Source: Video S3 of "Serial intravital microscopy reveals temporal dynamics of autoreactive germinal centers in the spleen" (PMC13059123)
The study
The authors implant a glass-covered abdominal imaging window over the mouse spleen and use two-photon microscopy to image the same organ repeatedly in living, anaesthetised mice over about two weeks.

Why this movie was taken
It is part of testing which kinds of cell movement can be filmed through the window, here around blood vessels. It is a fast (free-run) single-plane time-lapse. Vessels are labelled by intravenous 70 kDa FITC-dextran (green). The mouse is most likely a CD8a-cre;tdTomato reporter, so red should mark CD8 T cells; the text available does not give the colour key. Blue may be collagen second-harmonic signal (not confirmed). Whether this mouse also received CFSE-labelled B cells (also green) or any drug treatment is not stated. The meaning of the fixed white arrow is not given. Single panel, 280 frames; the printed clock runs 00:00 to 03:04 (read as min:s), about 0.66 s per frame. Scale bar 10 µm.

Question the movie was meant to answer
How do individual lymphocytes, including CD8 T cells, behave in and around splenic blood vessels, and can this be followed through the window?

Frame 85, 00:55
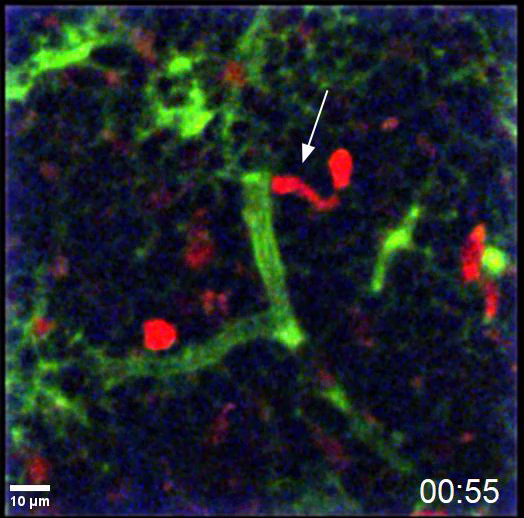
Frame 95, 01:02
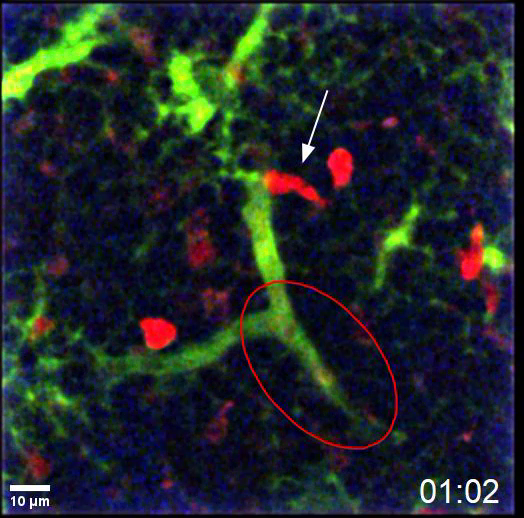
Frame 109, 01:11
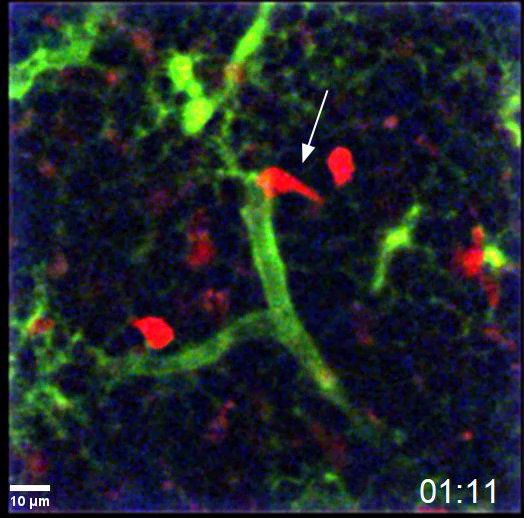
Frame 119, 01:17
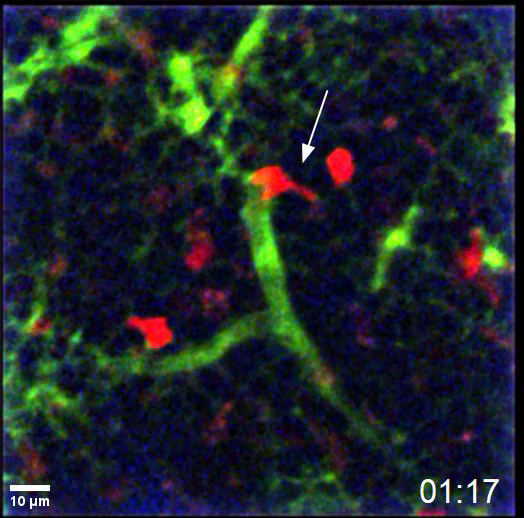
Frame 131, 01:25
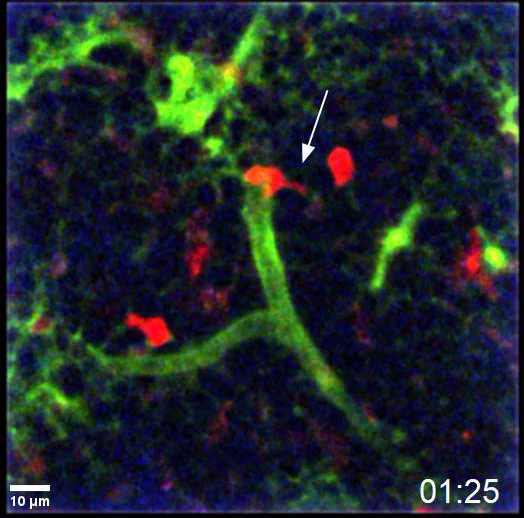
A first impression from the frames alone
Resolvable blood-cell gaps and stalls begin only when the T cell reaches the upstream end of the capillary. Seen: the notes list about eight dextran-free gap episodes in the daughter branches (00:54, 01:18, 01:29, 01:40, 02:18, 02:26, 02:35, 02:55). None is recorded in the first 54 s, when the lumens look continuous. The first gap opens within seconds of the T cell's front touching the vessel margin (00:52-00:55). Blood moves from that end toward the fork, so the T cell sits upstream of every stall. Inference: the cell may press on, enter or stiffen the inlet, slowing flow enough for blood cells to pause and become visible in 0.66 s frames. An extravascular or intravascular T cell acting as a local flow resistor would be unexpected, and would help explain stalls at two separate sites. Chance clustering, or a leukocyte-rich stretch of blood, is a serious alternative because the counts are small.

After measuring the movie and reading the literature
Late blood-cell plugs; T-cell cause untested
In one spleen movie, all 12 plugs that I count in two small vessel branches, most of them probably white blood cells, appear after a T cell's tip reaches the feeding vessel, but with one contact and a slight change in focus or in a branch's width at about the same time, nothing here shows that the T cell causes them.

Tests that could settle cause, red-cell velocity across contact, repeated contacts and contact-free matched capillaries, cannot be run on this file. What follows is one T cell at one fork.

The reader's timing holds. Of twelve plugs that I count by eye in the two daughter capillaries, twelve begin at or after frame 84; ten are in the right branch. The automatic list puts one of twelve earlier, a diffuse dimming at frame 18. Synthetic plugs inserted early were recovered 94-100% of the time at comparable depth, though fast, blurred cells would escape. The T cell's tip meets the vessel edge at about frame 84. An even scatter leaves the first 83 frames empty with probability 0.015, an equally long gap anywhere 0.19, and 0.12 for the six longer stalls.

The mechanism is not supported. In four of four right-branch stalls, that branch freezes (correlation 0.87-0.96) while the parent keeps changing; the left does so in three of four, with 0.31 in the other. Across contact the flow proxy does not change significantly (p=0.81, 0.40, 0.12), but it is proven only for full stalls. The lumen at the contact end does not narrow (6.73 to 6.93 um). I withdraw the argument that gaps never coincide in both branches: chance gives that 57-69% of the time.

Some measurements oppose a plain coincidence. The mouth of the right branch is 5.6-5.75 um before frame 83 and 5.1-5.4 um after frame 89, a 7.8% fall. The parent just below the contact falls 4.8%, a drift begun earlier. Dextran brightens in the parent and right branch. A fixed green cell outside the vessels brightens too, so part of this is probably focus. One plane cannot separate focus from true narrowing, nor say whether the T cell had any part.

My reading, about 60%, is leukocytes lodging singly in a narrow branch, timed by chance or clustered arrival. Real narrowing or a focal change takes about 27%, the T cell about 8%. That the T cell passes outside the wall is inferred from its leftward exit over a green lumen, and leukocyte identity from size.

The source says lymphocytes circumnavigate vessels or are carried by flow, and its ellipses mark a red and a dark cell. Figures 1-3 and the whole supplement text add no flow data. Leukocyte stalling at narrowed capillaries is known in brain. What is new is only the splenic setting.

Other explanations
1. Another change near frame 85: real narrowing of the right mouth, or a small focal/optical shift (about 27%). For: width steps down between the bins before 83 and after 89 and stays down, in the branch with 10 of 12 plugs. Optical part: a fixed extravascular green cell brightens in parallel (151 to 171-179, back to 147 by the end), as does the upper green cluster, with background flat at 20-21; structural correlation with the first block also falls. Against: plugs are real and move, so focus alone does not make them; the mouth stays narrower when the green cell's brightness has returned. Real narrowing and focal shift cannot be separated in one plane.
2. T cell as upstream resistor (about 8%). For: timing; slight downstream narrowing; the mouth narrowing could even follow from lower pressure. Against: no width loss at the contact end, parent keeps decorrelating, no significant flow-proxy change, 10 of 12 plugs in one daughter. Not excluded.
3. Field-wide flow change (about 3%). Upper vessels fluctuate before and after: low fraction 0.22 vs 0.29 and 0.19 vs 0.23; overlap with gaps shift p=0.26. Imperfect controls.
4. T cell partly inside the lumen (about 1%); pure imaging artefact (about 1%): plugs advance over successive frames (211-214, 222-225).

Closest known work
Nearest: PMC11537984 (opened, passages): leukocytes stall in brain capillaries, mostly near pericyte constrictions; stalled neutrophils exceed the lumen. Same: leukocyte-sized plugs, narrowing. Differs: brain, disease model, no extravascular T cell.
PMC10495839 (opened, passages): spontaneous cortical stalls, most under 8 s. Same: brief stalls. Differs: brain.
PMC7237890 (opened, passages): splenic T cells move along the outside of flowing vessels. Differs: no stall analysis in passages read.
PMC7220926 (opened, passages): neutrophils raise resistance of small branches at bifurcations. Differs: chemotactic migration.
PMC13721799 (opened, passages): spleen imaging; no stalls in passages read.
PMC13059123: source.
Left as new: brief leukocyte-sized stalls in two branches of one splenic fork, a new setting for a known event. The T-cell link is not established. Nothing in the hits (titles and openings) described one.

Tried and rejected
Loose thresholds flag many early frames as diffuse dimming, not counted. Frame 18 rejected by eye. Absence of right-left overlap was first taken as evidence against an inlet resistor; a shift test shows it is uninformative, so withdrawn. My first statement that the vessel barely narrows was too broad: the contact end does not, the right mouth does by 7.8%. Brightness rise examined: partly shared with an extravascular green cell, so at least partly optical. The left mouth showed no change in block means (5.26+-0.23 to 5.41+-0.07), but the longer bins give 5.5-5.7 falling to 5.1-5.2 late; the two disagree. Upper vessels tested as controls, imperfect.

